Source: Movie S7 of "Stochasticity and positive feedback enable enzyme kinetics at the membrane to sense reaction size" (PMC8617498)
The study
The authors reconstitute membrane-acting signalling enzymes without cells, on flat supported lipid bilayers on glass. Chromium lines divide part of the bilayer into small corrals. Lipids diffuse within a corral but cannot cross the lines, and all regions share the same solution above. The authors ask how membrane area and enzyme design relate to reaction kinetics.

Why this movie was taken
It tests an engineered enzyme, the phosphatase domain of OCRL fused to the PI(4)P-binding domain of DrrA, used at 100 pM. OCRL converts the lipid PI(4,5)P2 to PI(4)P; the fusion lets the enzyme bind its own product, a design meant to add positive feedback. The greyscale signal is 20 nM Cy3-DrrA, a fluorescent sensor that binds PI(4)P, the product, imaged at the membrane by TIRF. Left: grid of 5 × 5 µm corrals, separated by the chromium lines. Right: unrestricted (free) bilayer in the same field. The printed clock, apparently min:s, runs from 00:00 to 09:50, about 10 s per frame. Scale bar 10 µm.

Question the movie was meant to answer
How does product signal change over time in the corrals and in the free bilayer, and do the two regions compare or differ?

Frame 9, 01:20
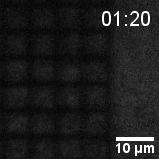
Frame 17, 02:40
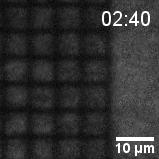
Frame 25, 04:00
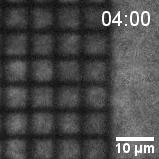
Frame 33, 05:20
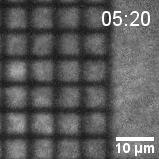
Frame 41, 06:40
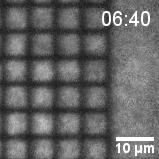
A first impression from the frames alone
The corrals are delayed almost uniformly: a shift in the mean with little scatter. Seen: the corrals brighten as a cohort; the notes put their half-times within about 15 s of the mean, while the lag behind free membrane is about 55 s. This is puzzling. In a well-mixed reaction with many enzyme visits, rate per area should not depend on compartment size, so a size effect is expected to come from small numbers, which should also scatter the corrals. The notes' idea that many visits average out chance explains the small scatter but not the delay. Inference, alternatives: (a) short, frequent visits whose product-enzyme correlations lower the mean rate but average out over minutes; (b) a deterministic loss, in which enzyme that unbinds and would rebind nearby meets chromium instead. The grid repeats about every 7 µm for 5 µm corrals, so roughly half its area may be unavailable for rebinding; (c) enzyme adsorption or altered membrane next to chromium.

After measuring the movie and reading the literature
Small membrane patches react late, nearly in step
All 23 walled-off 5 µm membrane squares in this movie fall behind the open membrane, by about a minute, with little spread between them, as the source paper itself reports; why the delay is so large for so little spread is not settled.

The cause of this delay is untested: nothing here varies the chromium lines or follows single enzymes. What is seen is firm for one field of one movie. All 23 of 23 corrals reach half-signal later than free bilayer, at 222 s on average against 164 s. Their SD is 7.8 s; image noise explains about 4 s, leaving about 3% real scatter. Lag divided by SD is 7.5, with a 95% interval of 6.5-10.0. The lag grows with time, so 'shift' is loose, and the corrals are slowest, relative to free bilayer, at the very start. Free bilayer also begins at a higher fraction of its plateau, and the corral column beside it is fastest, so start conditions and stray light may contribute.

Other movies separate the two halves of the finding. A mean lag appears in 2 of 2 other feedback-enzyme movies, but low scatter in 0 of 2: PIP5K and PTEN-DrrA corrals vary widely. Of three no-feedback movies, two show half-time differences within 6 s and one, noisy, shows corrals faster.

The source paper reports the observation. Its text says corrals vary little and are consistently slower. Fig. 3D plots this reaction, SI Fig. S2F its single-corral traces, and the SI admits that the minimal model spreads too much.

What is left is a number. The published schemes, re-run approximately, give lag/SD of at most 0.63 in 18 runs. A wider scan gives 1.3 (154 of 162 settings finished). Letting bound enzyme recruit more enzyme gives 2.4 (130 of 135), with at most 15% lag when scatter is below 6%. The movie has 35% lag. Well-mixed models of the kinds tried fall short; that does not exclude every stochastic mechanism, and the authors call their model non-literal.

My deterministic alternative did not come out cleanly. Extra enzyme loss reproduces the size of lag and scatter with one tuned parameter. Yet in 4 of 4 shape fits a slower product-independent start described the corrals better, and weakening feedback alone described them worst. The first result counts against simple edge loss, the second against simple blunted feedback, and a slower start could partly reflect unequal starting levels.

I therefore leave the mechanism open: a modified stochastic mechanism 40%, edge loss 25%, slower or unequal start 25%, other 10%. The nearest paper I opened besides the source, PMC9470164, studies scatter in the same corral format, not a uniform lag. The observation is in print; only the lag-to-scatter comparison is added.

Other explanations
(1) Stochastic feedback (reader's a; source's view), 40%. For: feedback dependence, published simulations. Against: lag/SD at most 0.63, 1.3 and 2.4 in three model sets against 7.5 seen; weakened feedback alone fits the curve shape worst.

(2) Edge loss or shortened dwell (reader's c), 25%. For: would be uniform; extra loss of 40% gave mean 199-211 s and SD 9-10 s with about 1000 visits, a tuned parameter showing sufficiency only. Against: beaten in shape in 4 of 4 fits by a slower product-independent start; no direct evidence; controls ran at 50 nM-23 µM against 100 pM here, so they do not isolate it.

(3) Slower start near chromium (adsorption, altered membrane) or unequal reaction before frame 1, 25%. For: best shape fit 4 of 4, initial slope ratio 0.54-0.56, different starting levels. Against: OCRL without feedback is not slower on such a grid, though at 500 times the concentration.

(4) Lost rebinding over chromium (reader's b), within 'other'. For: pitch about 7 µm. Against, by established physical reasoning: over inert chromium, fresh arrivals compensate, and depletion would favour corrals.

(5) Imaging or normalisation artefact of the whole lag, below 5%, within 'other': background, brightness and control checks.

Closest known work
Nearest: PMC8617498, the source (opened). Same movie, same observation, scatter mismatch acknowledged in its SI. Left as new: only the number, lag/SD 7.5 in 23 corrals against at most 2.4 in the models tried.
PMC9470164 (opened at matching passages): 5 µm chromium corrals, heterogeneous completion for wild-type PIP5K and little for its dimer mutant; about scatter, not a uniform lag against free bilayer.
PMC11405805 (opened by keyword): only bibliography matched.
Not opened, abstracts only: PMC4687633, theory of size sensing by clustering; PMC4671060 and PMC4161299, membrane hopping of C2 domains and PTEN.
Hansen et al. 2019, cited by the source, was not found in the searchable set and not read.

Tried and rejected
Rigid delay (worse than time stretch). Chromium background and plateau brightness as causes. Grid artefact common to all enzymes (no half-time lag in the 3 no-feedback movies). Source models with printed constants, a 162-setting scan, 8 unfinished, and a 135-setting cooperative scan, 5 unfinished, as sources of large lag with small scatter. My earlier first choice, edge loss, was demoted after the shape fits. A free-strip gradient was absent, but lipid mixing would blur it. Not tested: spatially explicit models.

